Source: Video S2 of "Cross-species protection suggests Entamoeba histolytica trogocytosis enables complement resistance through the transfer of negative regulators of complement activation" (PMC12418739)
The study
The authors work on the parasite Entamoeba histolytica, its contact-dependent interactions with other cells, including trogocytosis (taking bites of a living cell), and how these relate to lysis of the amoebae by serum complement.

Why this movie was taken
To look at amoebae together with Sf9 insect cells, a cell type in which the complement pathway is not conserved. Live trophozoites (HM-1:IMSS) were labelled with the dye CMFDA (shown cyan/blue) and Sf9 cells with CellTracker red CMTPX (shown orange); these are whole-cell dyes, not markers of a particular structure. Cells were co-incubated in a chamber at 35°C and imaged with a 63x objective on a Zeiss LSM 980 with Airyscan2 using rapid z stacks, denoised and probably shown as a top-down 3D projection (Imaris), as described for the companion figure. Single panel. The printed clock runs from 0:00:00.000 to 0:04:32.120 (h:min:s). The view is rescaled during the movie: scale bar 25 µm in the first frame, 15 µm in the last.

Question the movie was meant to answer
How do the amoeba and the Sf9 cells interact when they are in contact, and what happens to the labelled material of each over time?

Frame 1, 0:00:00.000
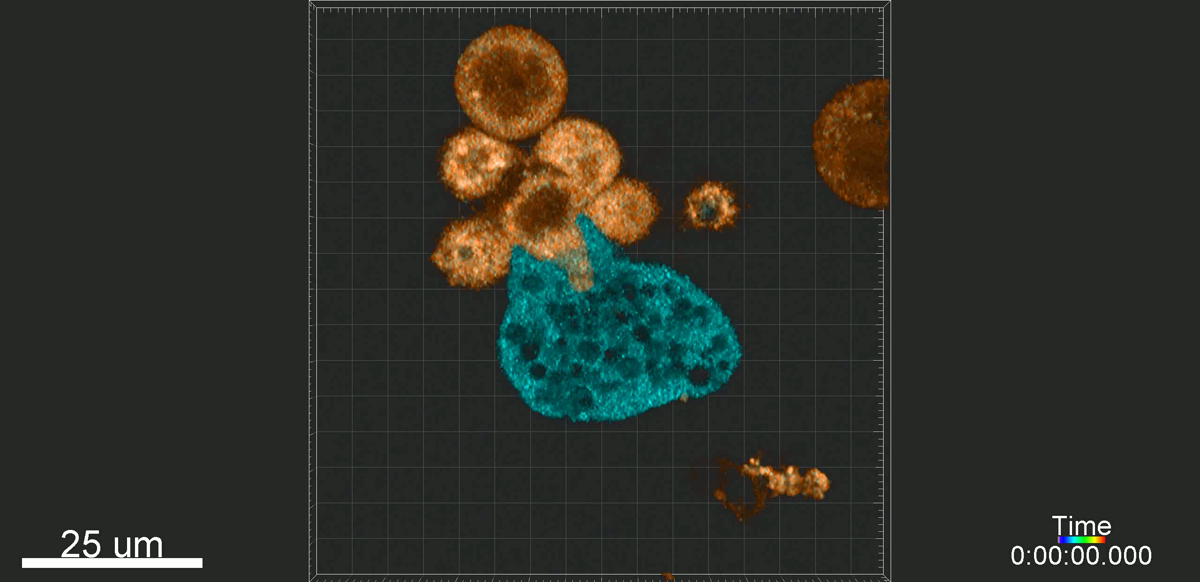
An Entamoeba histolytica trophozoite is gripping an Sf9 insect cell and appears to be drawing part of it inward, as expected in early trogocytosis. The amoeba, about 30 µm long, has extended two pointed projections around the lower side of one Sf9 cell in a cluster. Between them, a narrow tongue of CMTPX-labelled material, a few micrometres wide, runs from that cell into the amoeba's outline. It still looks continuous with the Sf9 cell, so no bite has visibly separated; in a projection, some of the overlap could be one cell lying over the other.

From other work, the amoeba attaches largely through its Gal/GalNAc lectin, then uses PI3K signalling and actin to pinch off and internalise pieces of living cells (PMC8616307). After biting human cells, it can display their membrane proteins, including complement regulators, and resist lysis (PMC8941920). Sf9 cells probably offer no equivalent protection, so the movie asks whether amoebae bite them at all.

CMFDA fills the amoeba's cytoplasm but is excluded from many round compartments, probably endocytic vacuoles. No large vacuole holds CMTPX, but a speck under 1 µm lies inside the amoeba's outline and another sits at its rear edge, so a small earlier meal is possible. Most neighbouring Sf9 cells remain rounded and dye-filled. A small isolated one has a CMFDA-tinged centre well away from the amoeba, so this tint does not come from contact seen here. A shrivelled fragment nearby probably comes from a damaged cell, cause unknown.

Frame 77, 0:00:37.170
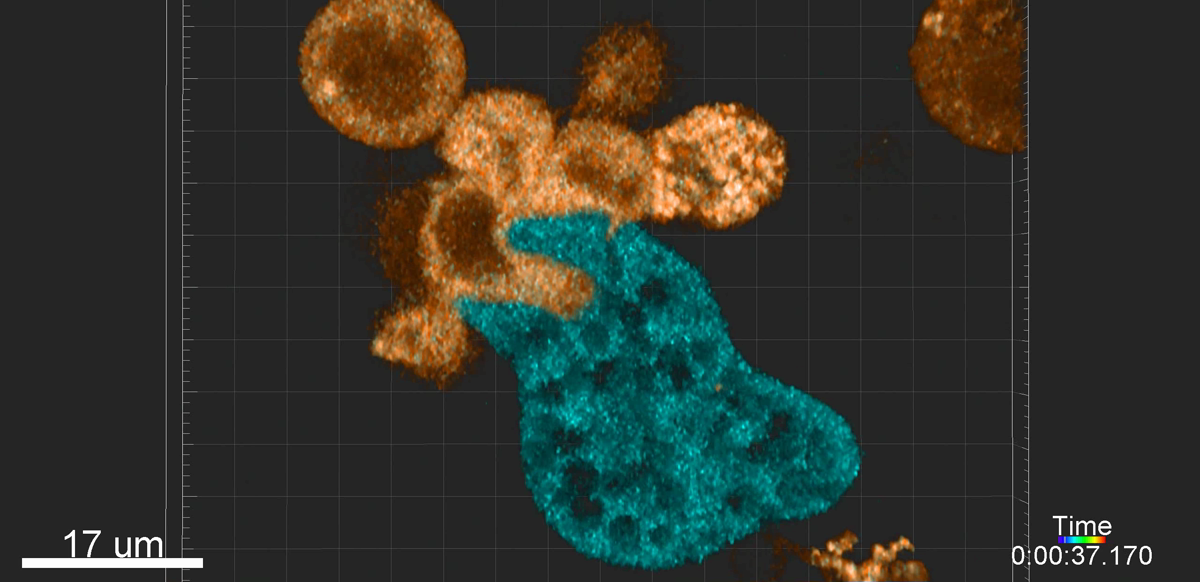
The amoeba is deepening its grip on the same Sf9 cell but has not yet cut a piece free. Its upper arm changes from a pointed spike into a blunt finger about 4 µm wide, wedged between the held cell and its neighbours, while the lower arm keeps hold. The CMTPX-labelled tongue between them thickens and lengthens to nearly 10 µm, still joined to its cell. Actin polymerisation probably drives the arms around the tongue, with contraction or suction drawing it in. The dim region, probably the Sf9 nucleus, stays outside, so the tongue is mostly cytoplasm.

From about 30 s the amoeba's far side bulges into a broad lobe away from the contact. Cytoplasm probably flows into this pseudopod, which could put tension on the tongue. A thin CMTPX wisp also enters a cleft beside a neighbouring cell, perhaps a second, smaller nip.

The CMTPX specks inside the amoeba, present from the start, are joined by a loose cluster from about 9 s, away from the tongue and beside dark vacuoles. They probably come from earlier bites moving into the imaged depth. Apparent growth of nearby Sf9 cells probably reflects vertical movement through the imaged volume.

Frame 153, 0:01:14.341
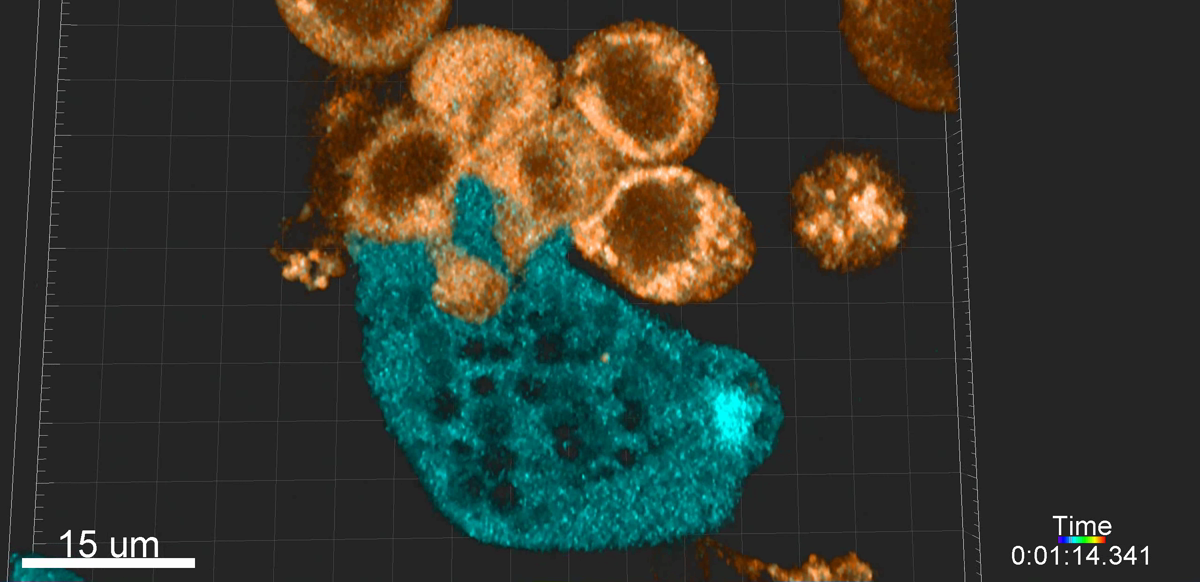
The amoeba is now turning the tongue into a bite, constricting its base while the inner end swells into a knob about 6 µm across. The tongue stays elongated until about 50 s, then its tip rounds up and a waist forms between the amoeba's finger and its far arm by about 1:02. Some CMTPX still appears to bridge the waist, so separation is not established. Actomyosin closure of the cup probably squeezes the neck; vertical drift of the cells could exaggerate the change.

The finger swings deeper between two Sf9 cells, and another small spike rises beside the second. CMTPX material from that cell now fills a wedge between them, strengthening the case for a second nip.

The amoeba broadens, and its vacuoles gather centrally, leaving vacuole-poor cytoplasm along its flanks. A CMFDA-rich patch brightens near the far lobe; its identity is unclear. The CMTPX speck persists inside, consistent with ingested material. The bitten Sf9 cell keeps its dye, so there is no sign of lysis.

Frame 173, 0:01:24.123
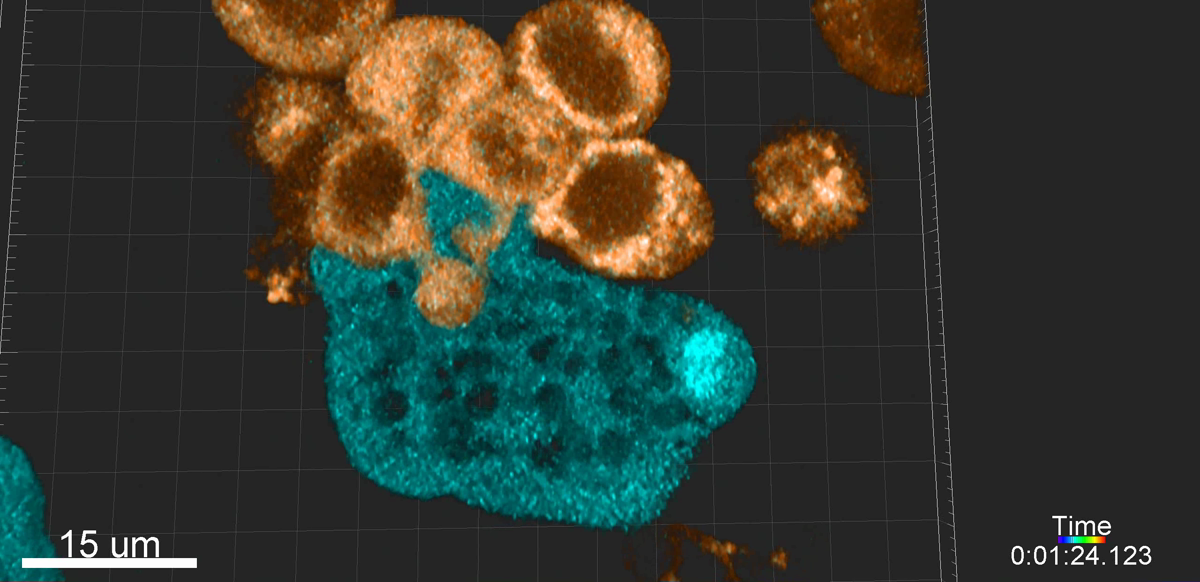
The amoeba has nearly closed off its first bite and is shaping a second. The CMTPX-labelled knob changes from slightly irregular to a compact sphere about 5–6 µm across by roughly 1:18, then holds that size. This fits a membrane-bound piece rounding up under tension as the cup's actin closes its neck. A faint CMTPX bridge to the Sf9 cell remains, so scission is still unproven.

Meanwhile the amoeba's finger broadens from a rod into a wedge and, from about 1:20, hooks around the CMTPX material beside it. That material narrows into a short curved stub, supporting a second cup forming within seconds of the first.

A dim CMTPX body about 1–2 µm wide appears in the far lobe near 1:16 and fades by 1:24. It is probably an earlier meal in a vacuole moving through the imaged depth, though digestion could also dim it. The lobe narrows as another flank bulges, so cytoplasm is probably being redirected there. The Sf9 cells still retain dye.

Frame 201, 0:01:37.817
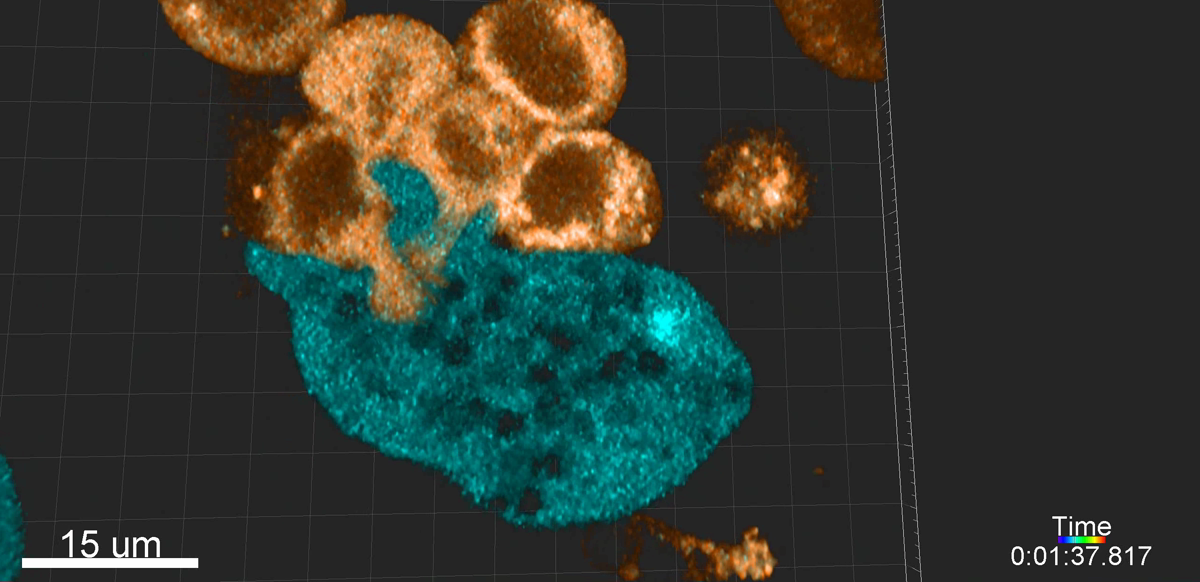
The amoeba is losing its near-closure on the first bite: the knob's neck reopens, although the knob itself survives. The CMTPX-labelled knob stays round and about 5.8 µm wide, and CMFDA-filled cytoplasm overlapping it makes it look ragged after about 1:31. Its link to the held Sf9 cell, however, thickens from a bridge under 2 µm to a solid stalk about 2.5 µm wide by 1:37. The cup's grip probably relaxed or slipped, letting cytoplasm move back through the neck, although a shift in depth could also reveal a bridge that was there all along.

The finger curves into a crescent whose base disappears behind CMTPX material, so it probably passes above or below the Sf9 cytoplasm. The second stub lengthens until it lies against the knob and its stalk; the two nips may be one pulled region split by the finger.

Away from the contact, the amoeba pushes out a smooth, vacuole-poor lobe between about 1:31 and 1:33, fast enough for pressure-driven, bleb-like flow. Vacuoles then move into it. The CMFDA-rich patch shrinks, and a CMTPX speck recurs beside vacuoles, consistent with earlier ingestion. The Sf9 cells still retain their dye.

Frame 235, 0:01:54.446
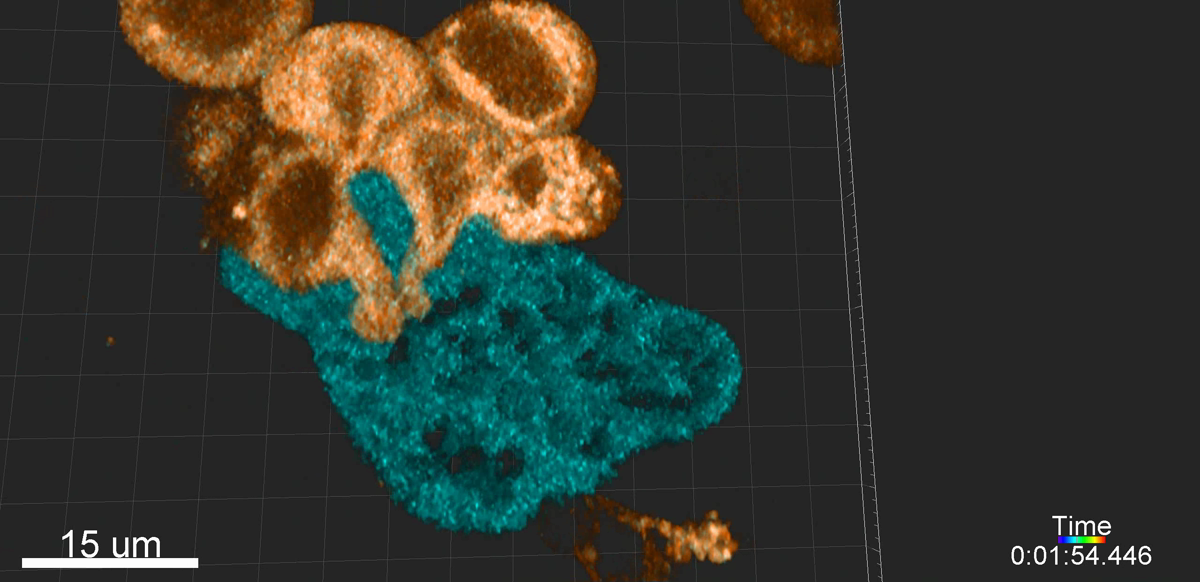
The amoeba keeps its hold on the Sf9 cells, but the neck of its larger bite goes on widening, so this nip is moving away from release. The CMTPX-labelled knob stays round throughout, shrinking only from about 5.8 to 5.3 µm. It dims until about 1:48, as overlapping CMFDA cytoplasm and a change in depth would make it do, and is bright again by 1:54. Its stalk grows from about 2.5 to more than 3 µm wide by 1:51, so Sf9 cytoplasm probably remains free to move through it.

By 1:54 the end of the second strand has rounded into a bead of about 2 µm beside the knob. The finger straightens into a tapered rod, and a CMTPX strand runs along each side of it, apparently from different Sf9 cells, so two separate nips again seem more likely than one split region. Actin may be gathering the bead, but it is not labelled.

After about 1:51 the amoeba pushes a blunt lobe away from the contact, and vacuoles stream in, as expected from cytoplasmic flow. The CMFDA-rich patch is faint by 1:41 and gone by 1:48, and a CMTPX speck reappears briefly near the edge, probably an earlier meal.

The isolated Sf9 cell fades while a neighbour's nuclear profile shrinks, which fits depth drift better than lysis.

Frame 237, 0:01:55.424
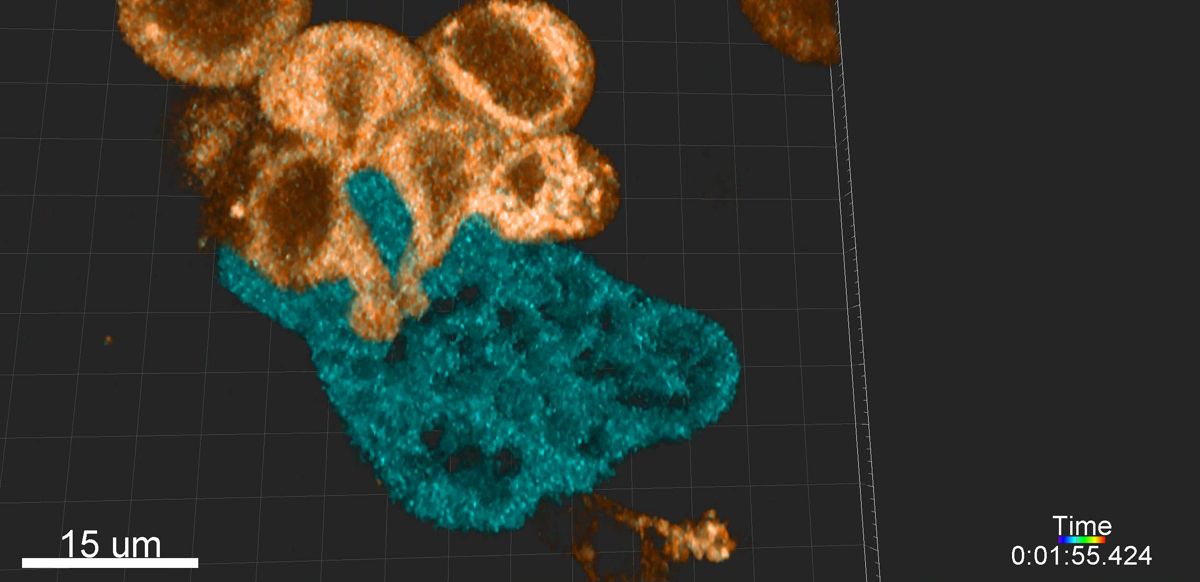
The amoeba still holds both nips and neither has visibly been released. Over this one second, the roughly 5.4 µm CMTPX-labelled knob and the smaller bead keep their shape and stay joined by strands to Sf9 cytoplasm on either side of the amoeba's finger. The Sf9 cells also keep their dye.

Even the vacuoles inside the amoeba hold their positions, although cytoplasm was streaming into the far lobe seconds earlier. The frames redraw a single z stack from a slightly shifted view, so this stillness does not show that flow or neck closure has paused. Nor does it independently confirm that the necks are stable. At most, no scission is detectable here. Whether actin is tightening around either neck remains a guess until the next clear change.

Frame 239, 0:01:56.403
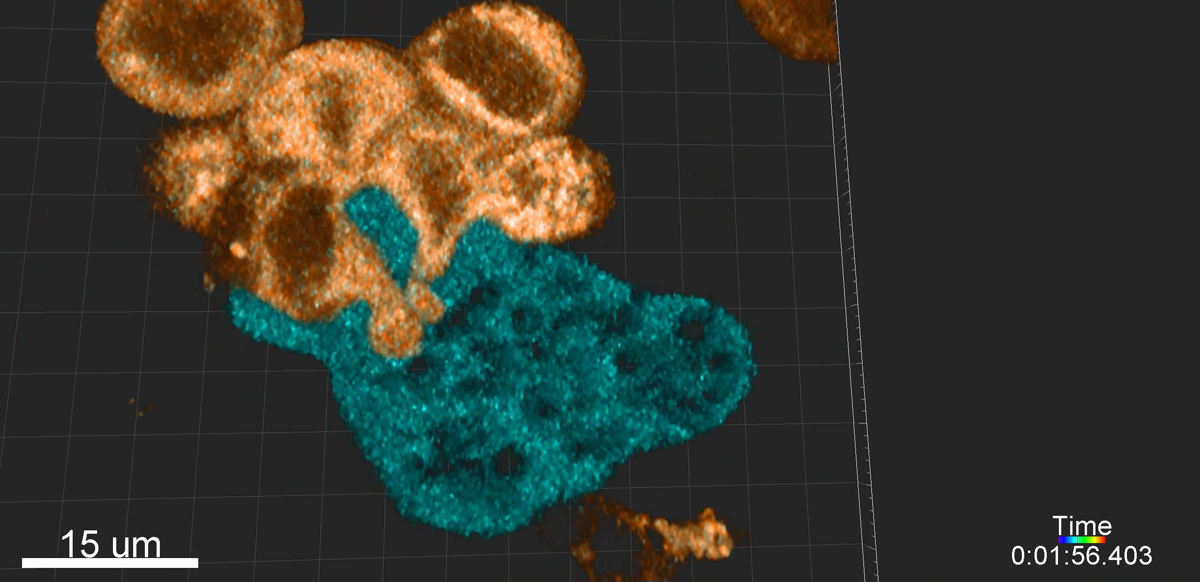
The amoeba is keeping both nips and is probably tightening the smaller one, but it has not released a bite. The larger CMTPX-labelled knob stays about 5.4 µm wide on a stalk of about 3.2 µm, essentially unchanged, so its neck is not visibly closing. The smaller bead, still about 2 µm wide, now has a notch where it meets the neighbouring cell's strand, and this waist narrows from about 2 to 1.5 µm. That fits actin squeezing a cup closed around Sf9 cytoplasm, although a change in sampled depth or viewing tilt could produce the same waist. The bead also lies against the larger knob's stalk, so its cytoplasm may not be isolated.

The amoeba's vacuoles change position in one step at about 1:55.9, with several round ones now distinct in the far lobe, then stay put. This is a new z stack following a redrawn one, so the vacuoles probably moved continuously between stacks.

The faded Sf9 cell beside the held cell brightens again, while another neighbour's nuclear profile becomes obscured. Both support depth drift and argue against dye loss by lysis.

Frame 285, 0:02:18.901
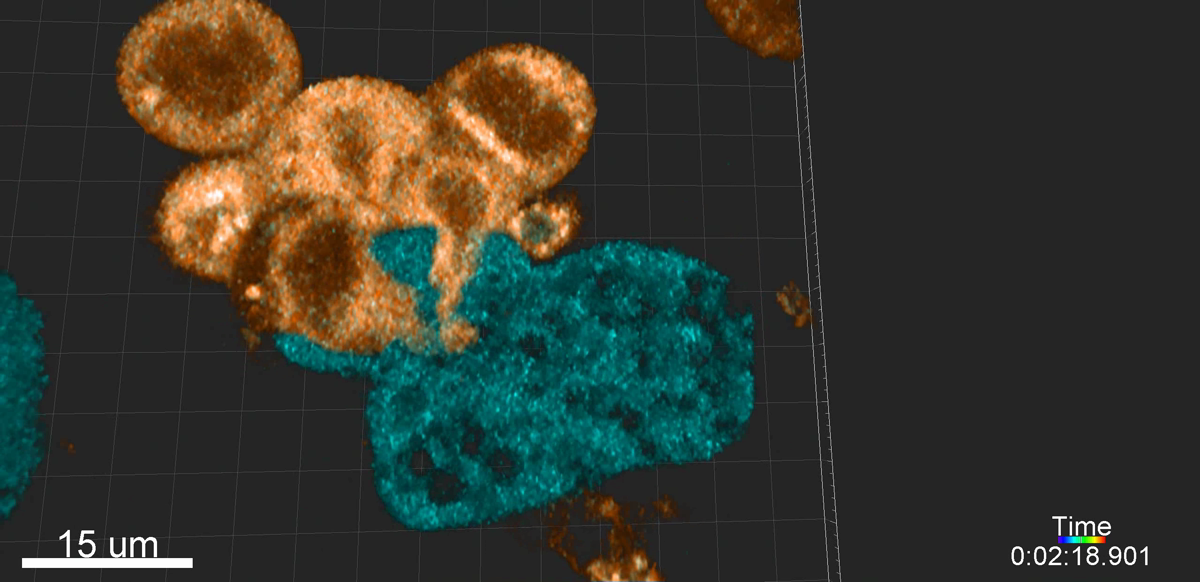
The amoeba loses its visible hold on the larger nip and nearly pinches off the smaller one, which then reopens. The roughly 5.5 µm CMTPX-labelled knob shrinks to about 4 µm by 1:58 and 2.4 µm by 2:05, and is gone by about 2:08, leaving a broad Sf9 margin. No matching CMTPX sphere appears in the amoeba, so the cytoplasm probably slipped back through its wide stalk, or the knob left the sampled depth; unseen scission remains possible.

The second strand ends in a foot 2–3 µm wide inside the amoeba's outline. The neck above this foot thins to 1 µm or less from about 1:58 to 2:12, then thickens again by 2:15, so actin probably squeezed it without cutting it. From about 1:59 a separate CMTPX speck about 1 µm wide lies a few micrometres deeper in the amoeba, perhaps a small trogosome of unknown origin. Beside the strand, the finger's tip spreads into a wedge on a thin neck.

Away from the contact, the amoeba fills out a broad, initially vacuole-poor flank from about 2:08, while large vacuoles stay clustered at its opposite end. A granular Sf9 profile shrinks around a CMFDA-tinged centre; an Sf9 cell in the same place showed this tint at the start, clear of the amoeba, so it is probably an internal compartment seen as the depth shifts. A second amoeba returns to the edge of view; the held cell keeps its dye.

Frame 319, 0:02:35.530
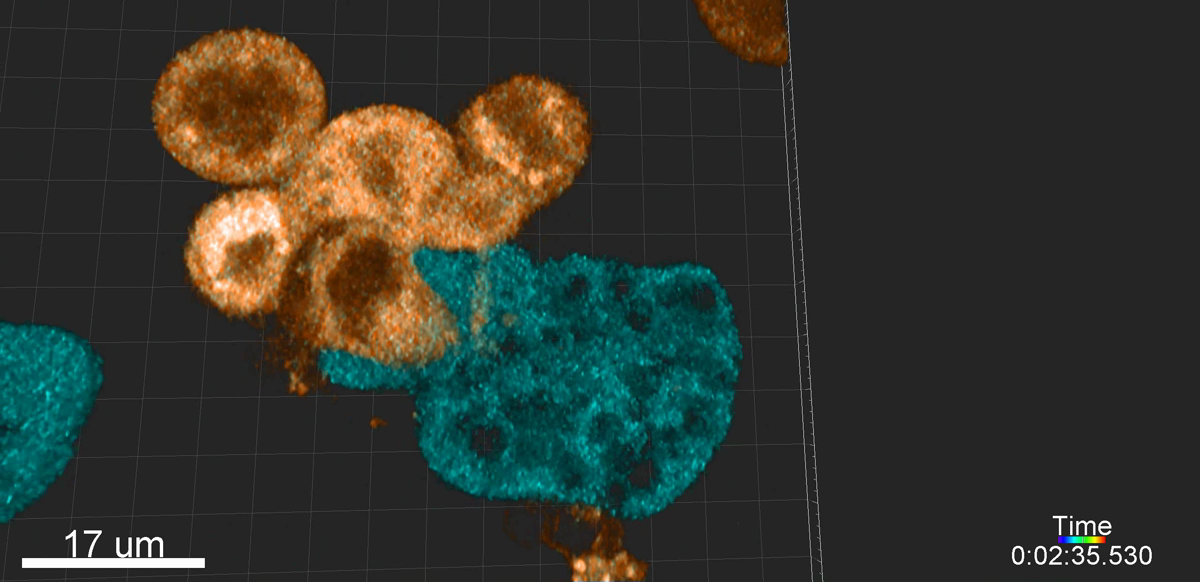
The amoeba is closing its cytoplasm around the second nip, although a completed bite is still not visible. The CMTPX-labelled strand thins from about 3 to 1 µm and fades, mostly after 2:27. Its foot is lost by about 2:35, and CMFDA-filled cytoplasm now flanks nearly its whole length as the finger's narrow neck broadens into the amoeba's body. Actin-driven spreading probably squeezes the strand, which could stretch, slip back or be severed. The CMTPX speck about 1 µm wide stays beside it without any visible link, so it is probably a separate internal body, but where it came from was not seen.

Shifting depth could also dim the strand: a neighbouring Sf9 profile shrinks, and the small CMFDA-centred one disappears by about 2:30. The held cell keeps its dye and tapers toward the contact with a smoother margin.

The amoeba shortens into a more compact shape. Vacuoles populate the formerly vacuole-poor flank, consistent with cytoplasmic mixing, and another lobe bulges away from the contact. The second amoeba edges closer but touches no Sf9 cell visibly.

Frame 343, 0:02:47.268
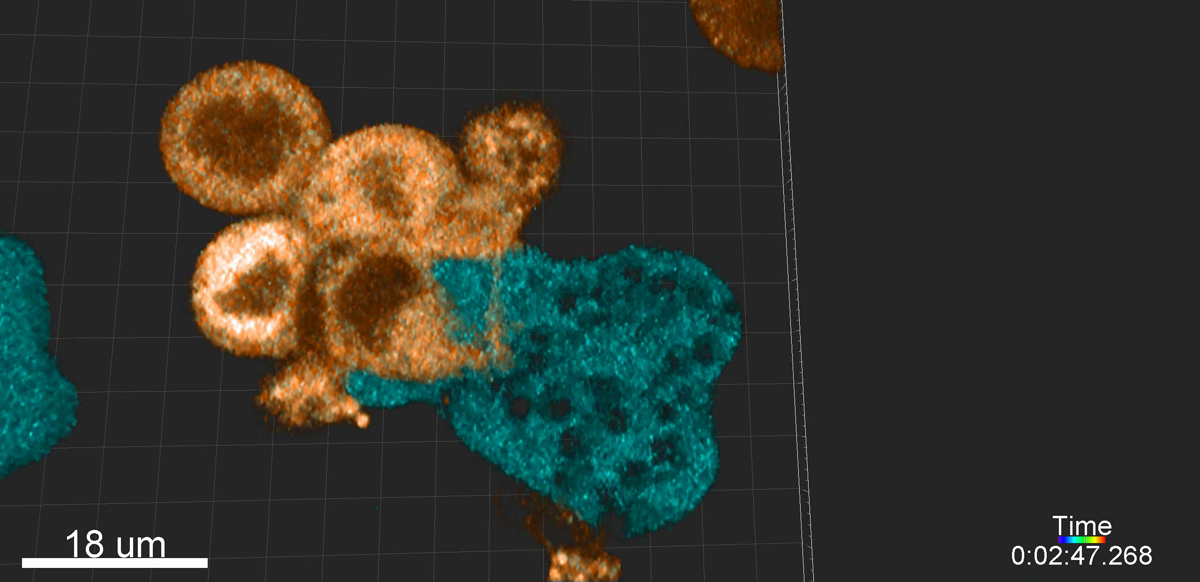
The amoeba is drawing the held Sf9 cell inward again, where the larger nip was lost. From about 2:37 a CMFDA-filled notch opens in the tip of this cell, so amoeba cytoplasm is probably pushing into or over it. By 2:45–2:47 the Sf9 tip meets the ragged foot of the second strand, and together they reach about 4 µm further in, still continuous with the Sf9 cytoplasm. A renewed actin-driven pull probably contributes, although a depth shift could reveal material that never fully slipped back.

The second strand is almost lost along its upper half from about 2:38 to 2:43, then returns as a thin line in the same place. A cut strand would not rejoin, so most of that gap was probably a loss of depth. The CMTPX speck about 1 µm wide stays distinct beside the strand, which strengthens the case for a separate internal body.

Away from the contact, the amoeba draws in one flank and tapers, while its opposite side indents into two lobes by 2:45, as expected from cytoplasm being redirected. One Sf9 profile shrinks while the debris-like body beside the lower arm fills out, probably through tilt or drift in depth. The held cell keeps its dye.

